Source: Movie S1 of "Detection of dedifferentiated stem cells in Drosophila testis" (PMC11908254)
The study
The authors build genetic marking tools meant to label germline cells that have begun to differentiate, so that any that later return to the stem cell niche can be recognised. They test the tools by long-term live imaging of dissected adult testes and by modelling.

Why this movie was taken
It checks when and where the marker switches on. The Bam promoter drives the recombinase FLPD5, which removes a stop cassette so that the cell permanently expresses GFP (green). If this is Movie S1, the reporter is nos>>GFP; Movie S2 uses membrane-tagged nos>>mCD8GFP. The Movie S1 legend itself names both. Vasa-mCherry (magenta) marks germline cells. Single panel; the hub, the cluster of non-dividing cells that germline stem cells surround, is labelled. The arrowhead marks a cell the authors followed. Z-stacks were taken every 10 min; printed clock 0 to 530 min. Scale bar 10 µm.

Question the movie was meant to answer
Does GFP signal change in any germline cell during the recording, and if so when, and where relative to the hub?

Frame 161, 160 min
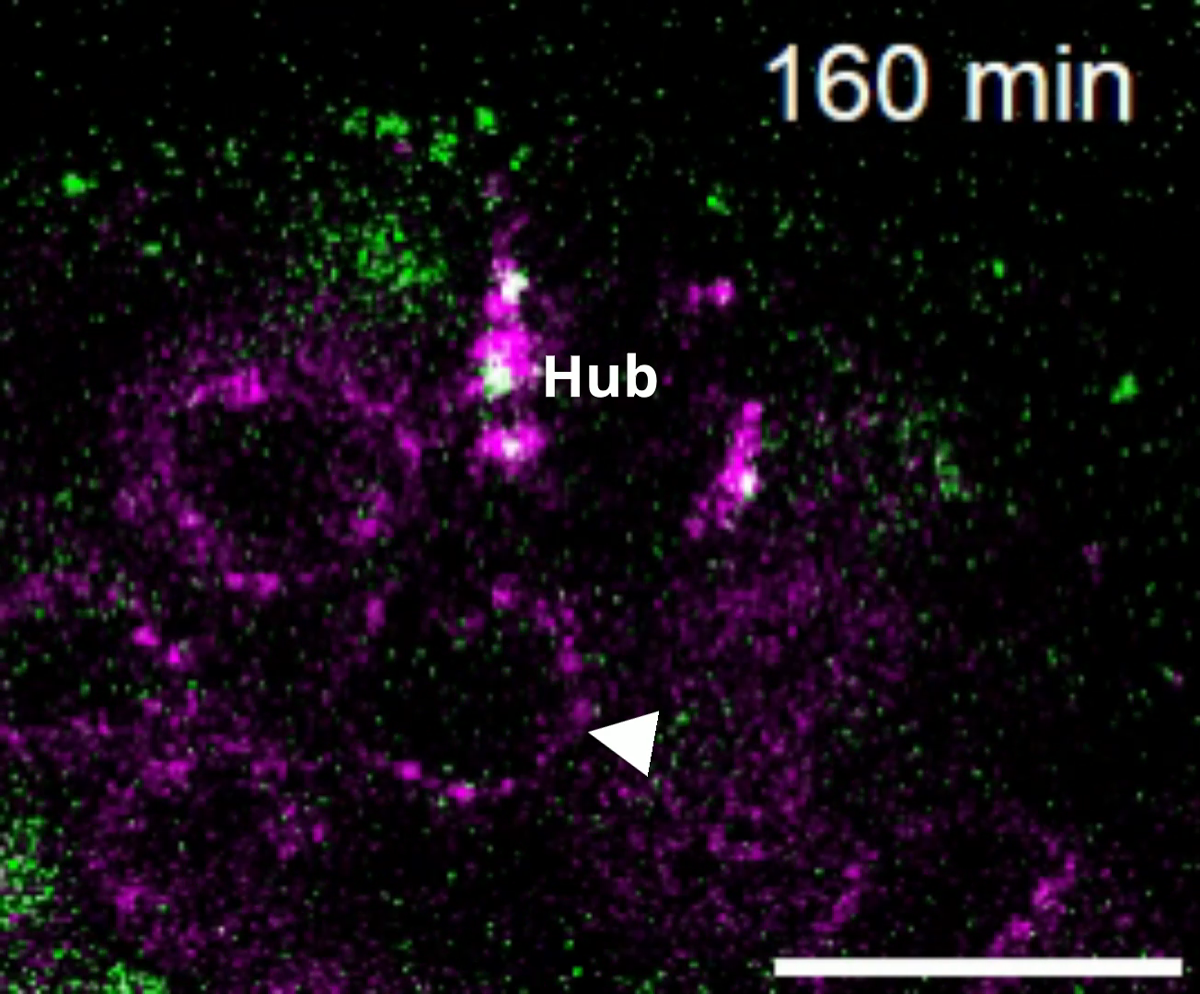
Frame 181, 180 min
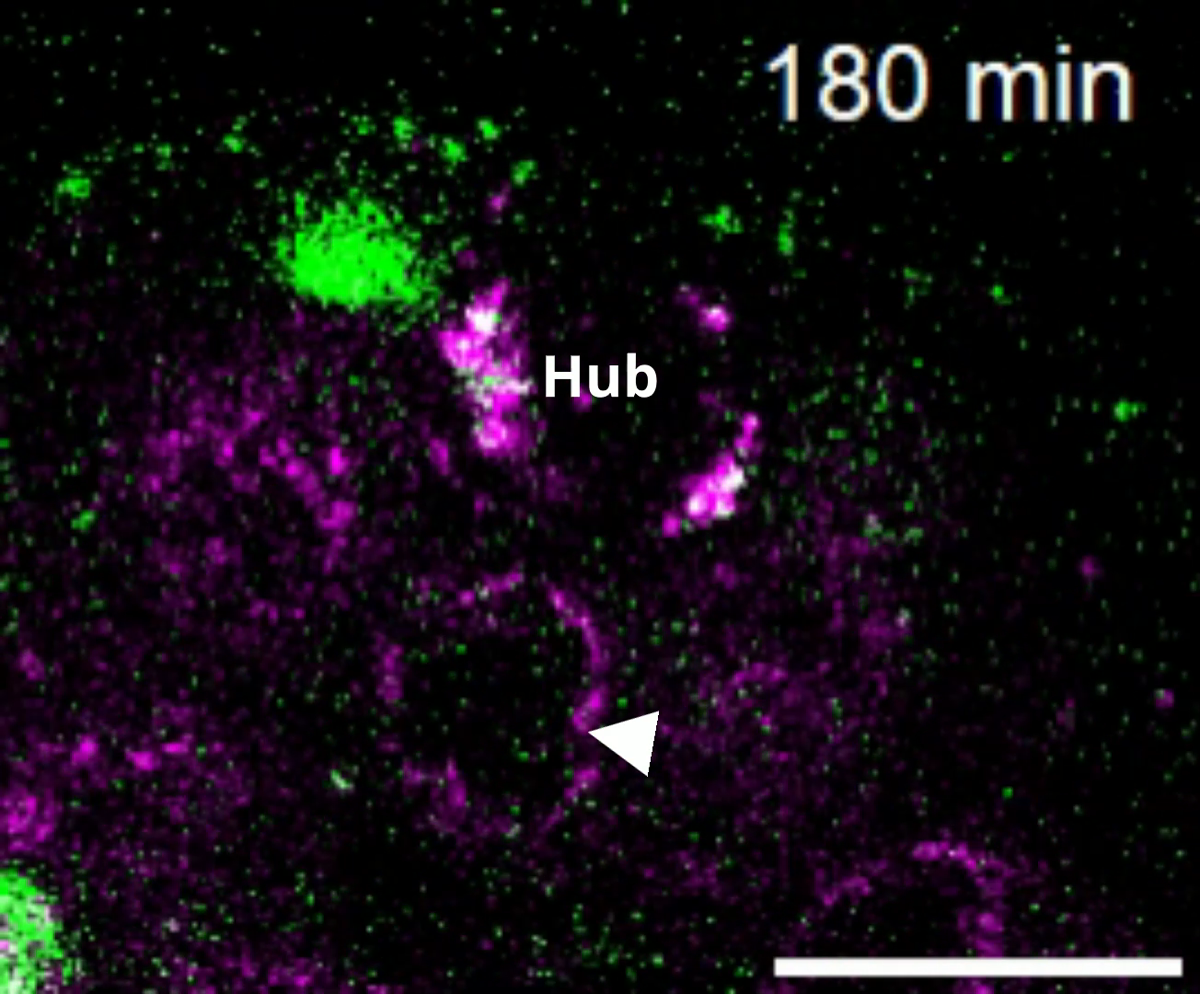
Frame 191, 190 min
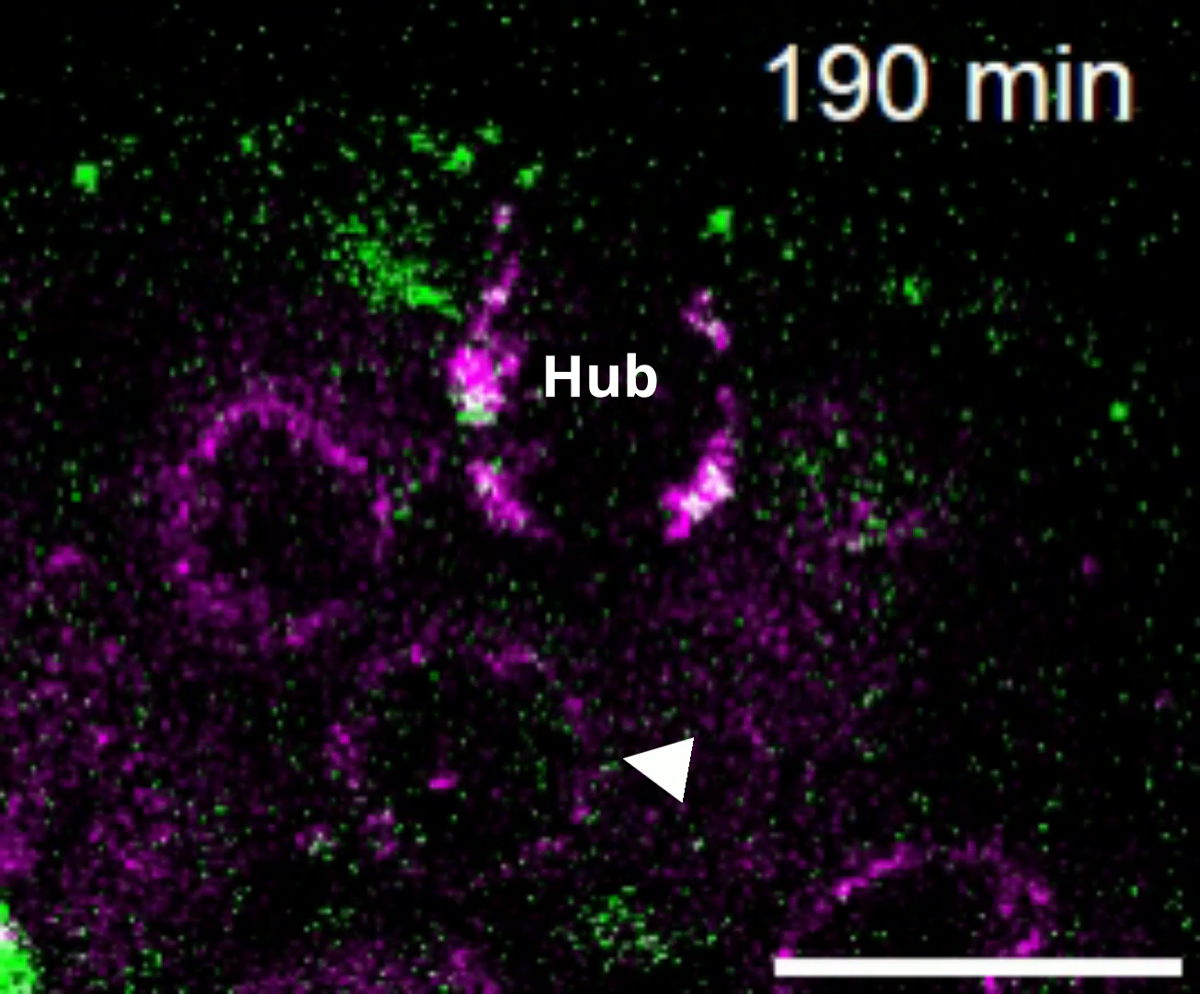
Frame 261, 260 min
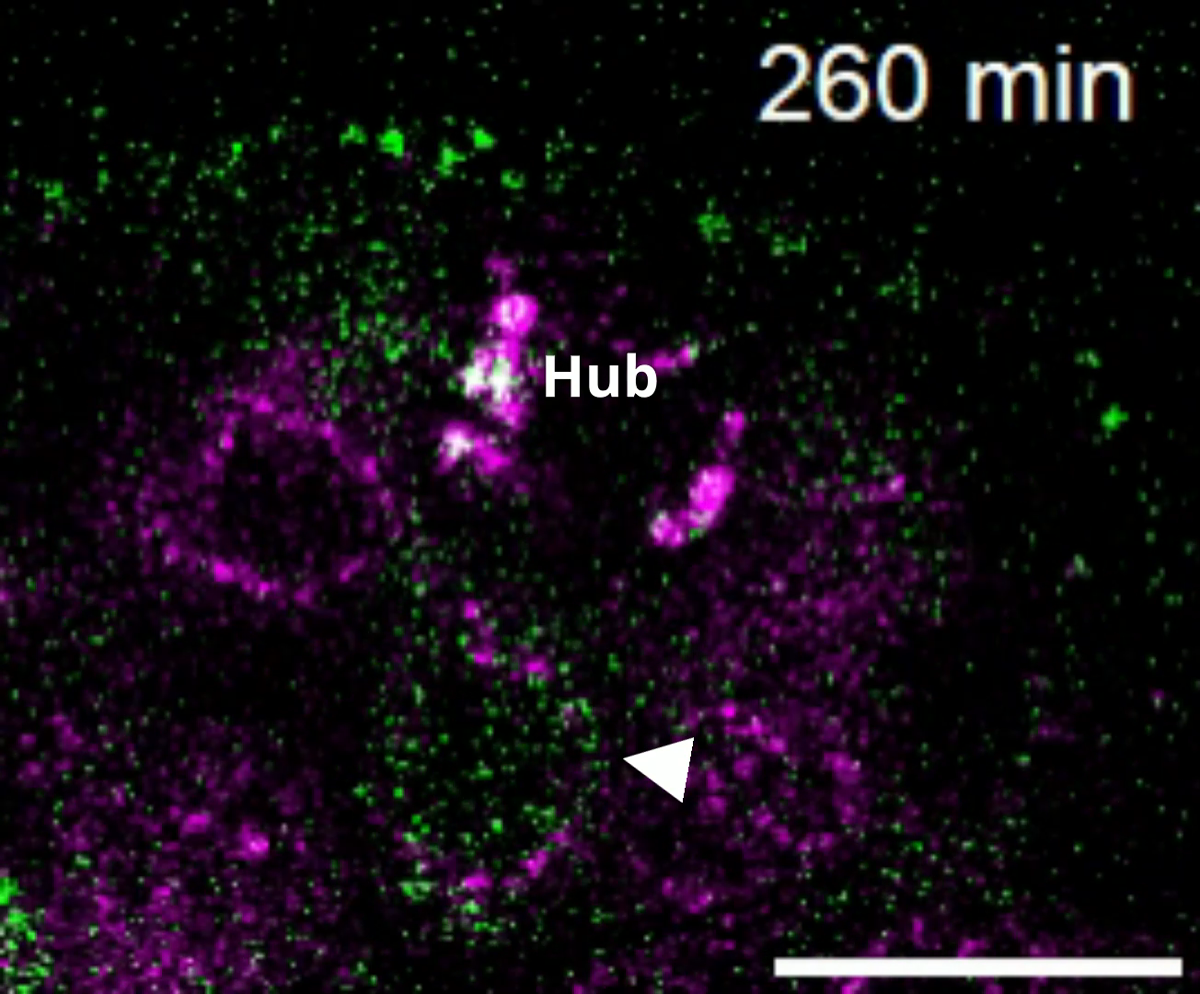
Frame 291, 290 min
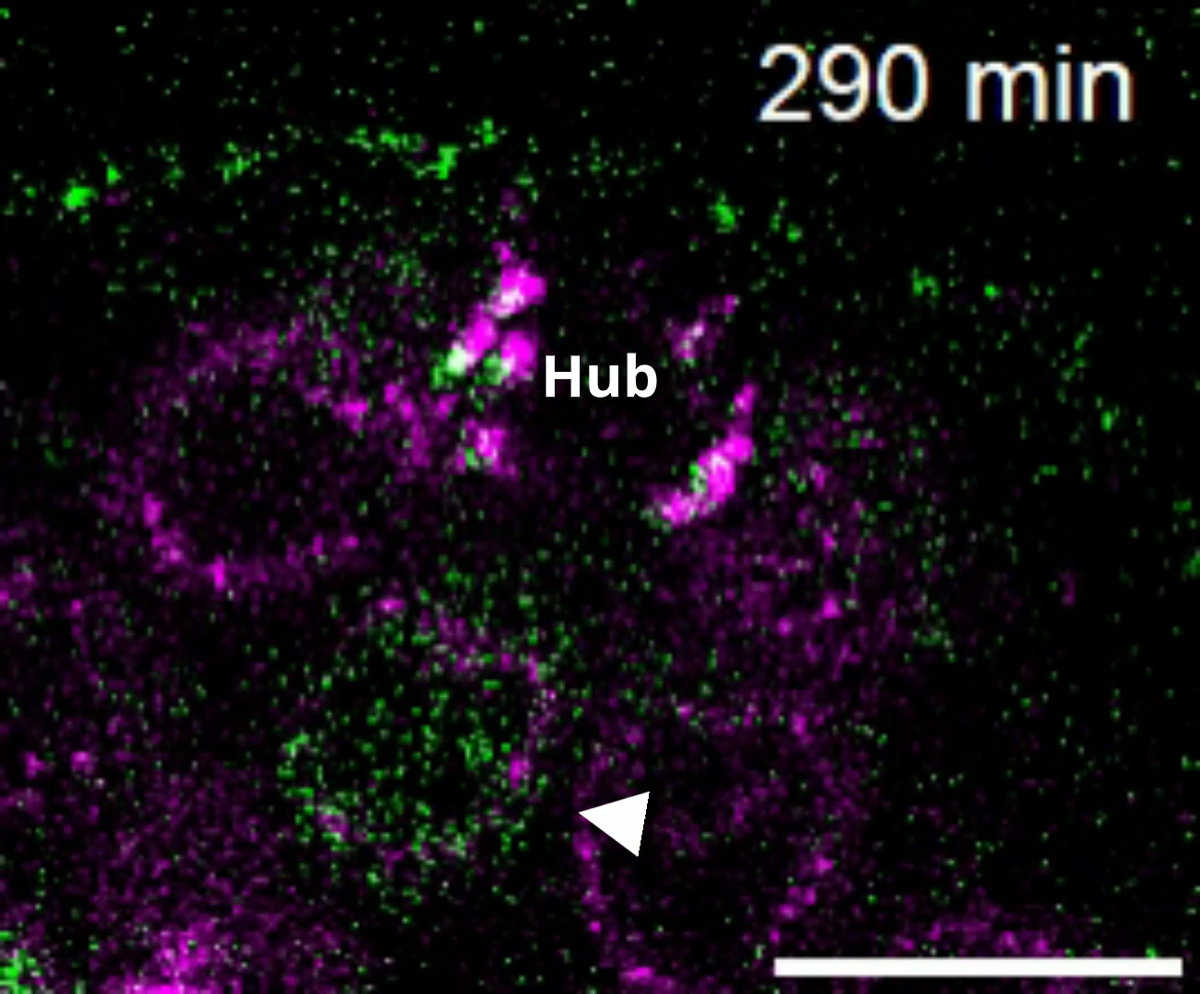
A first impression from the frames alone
Germ cell beside the hub gains marker GFP, but its identity is least certain just as GFP appears. Seen: the Vasa-ringed nucleus is GFP-dark at 160-180 min, sparsely speckled at 190-220 min, and GFP-filled by 270-290 min, while the flanking ringed nucleus stays dark. Caveat the notes underplay: the ring shifts about 1-1.5 µm and widens between 180 and 190 min, then is hard to follow at 210-220 min, just before GFP rises. Inference: gradual filling inside well-outlined rims favours new GFP in one cell. A slow exchange of a dark cell for a weakly marked one is not excluded, because another niche position seems to change nucleus earlier. If it is one cell, the marker can switch on at the niche without visible departure or return.

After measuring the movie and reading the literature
Stem cell gains leaky marker beside its niche
In this one recording, one germ cell touching the fly testis niche slowly turned green without visibly leaving; an unnoticed swap for a faintly green cell is unlikely but cannot be excluded, and the paper already presents this cell as its example of unwanted marking in stem cells.

Can a differentiation marker appear in a stem cell that never visibly left its niche? In this movie one germ cell just below the hub starts dark and ends filled with GFP. The first reader worried that the cell is hardest to recognise just as GFP appears.

First the limit. The test that would settle identity, following the cell through the z-stack, cannot be run, because the file shows one plane. I therefore asked how much the plane can tell.

The gain is real in the one cell followed. Nuclear GFP is 2.9 units until 150 min, 5.2 at 160-190, 8.8 at 200-230 and about 27 on the plateau, with the same course in a disc fixed in space. The left neighbour stays at 2-4. The rise takes about 140 min.

The caveat is also real. The ring moves 1.3 µm between 180 and 190 min, somewhat above the median step of 0.85 µm, and its outline is weakest at 210-220, when other ring-like shapes nearby score as well or better. GFP has probably begun to rise before that, though the ring-free measure supports this only weakly (p=0.064, or 0.016 after background subtraction).

Simulated exchanges show what the curve can exclude. Replacement by a fully bright cell is rejected, even smeared over an hour. Replacement by a faintly green cell that keeps brightening is not: it passes the same test in 53-89% of runs. Position argues against it. The best ring at the target never jumps more than 1.5 µm from 190 to 230 min and returns within 0.6 µm, while the visible nucleus change at the upper-left position gives a 5.4 µm jump. I put one continuous cell at about 87%.

The other movie shows a gonialblast gaining GFP away from the hub, so it does not repeat the niche event, and there is no recombinase-free control.

The source paper already reports this. Figure 2E outlines the same cell, and the text counts eleven GSCs turning GFP-positive within the niche in 27 niches, concluding that the marker leaks. The authors tracked cells in z-stacks, which I could not inspect. Their stills skip from 170 to 230 min. Figures 1, 4 and 5 add nothing on this recording.

Seen: one cell position beside the hub turning green, with no visible departure or return. Untested: that leaky recombinase caused it, when recombination happened, and what the cell did before recording. The result is sound and ordinary; my addition is an intensity trace and a bound on the swap.

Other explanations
1. Swap for a weakly marked cell that keeps brightening, about 8%: fits the intensity curve; against it, position continuity, a probable rise before the blur, and no second ring overlapping the target. The dark ring at the lower right at 210 would need about a 7 µm move in 10 min, and GFP was already rising in place at 200. 2. Swap for an already bright cell, under 1%: rejected by the simulations. 3. Slow focus change bringing in a GFP-positive neighbour, about 4%: the right-hand GFP cell does dim and brighten, so the displayed plane is not constant; against it, broad rings at both dark and bright ends and a roughly 6 µm nucleus sampled every 2 µm. 4. Display gain change: rejected, left nucleus and background flat. 5. Cell dedifferentiated or recombined before recording: separate from identity, compatible with the pixels, untestable here.

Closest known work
PMC11908254 (opened): same movie, same cell, same conclusion. What is left as new is only an intensity trace and a bounded swap test, not biology. PMC6070334 (opened, passages): bamGal4>FLP marking in testis, no marked GSCs at day 0, marked GSCs read as dedifferentiated and spurious labelling argued against; no live view of onset in the niche. PMC12458193 (opened, passages): bam promoter repressed by BMP signalling in GSCs, explaining expected silence, not the leak. PMC10850516: search result only, not opened. Journal version PMC12547877 was unavailable.

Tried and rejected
Automatic left-nucleus track in a check drifted onto the hub; replaced by a reseeded track, poor before about 80 min. Local-window correlation too noisy to settle identity. Ring-size fits vary by about 0.5 µm, too coarse. No halved nuclei or split ring suggesting division at 200-230 min (by eye). My first draft took the smooth curve as evidence against any swap; the simulations show it rejects only a swap for a bright cell, so I lowered the one-cell probability from 92% to 87%. The early rise at 160-190 is weaker in the ring-free measure than I first stated.

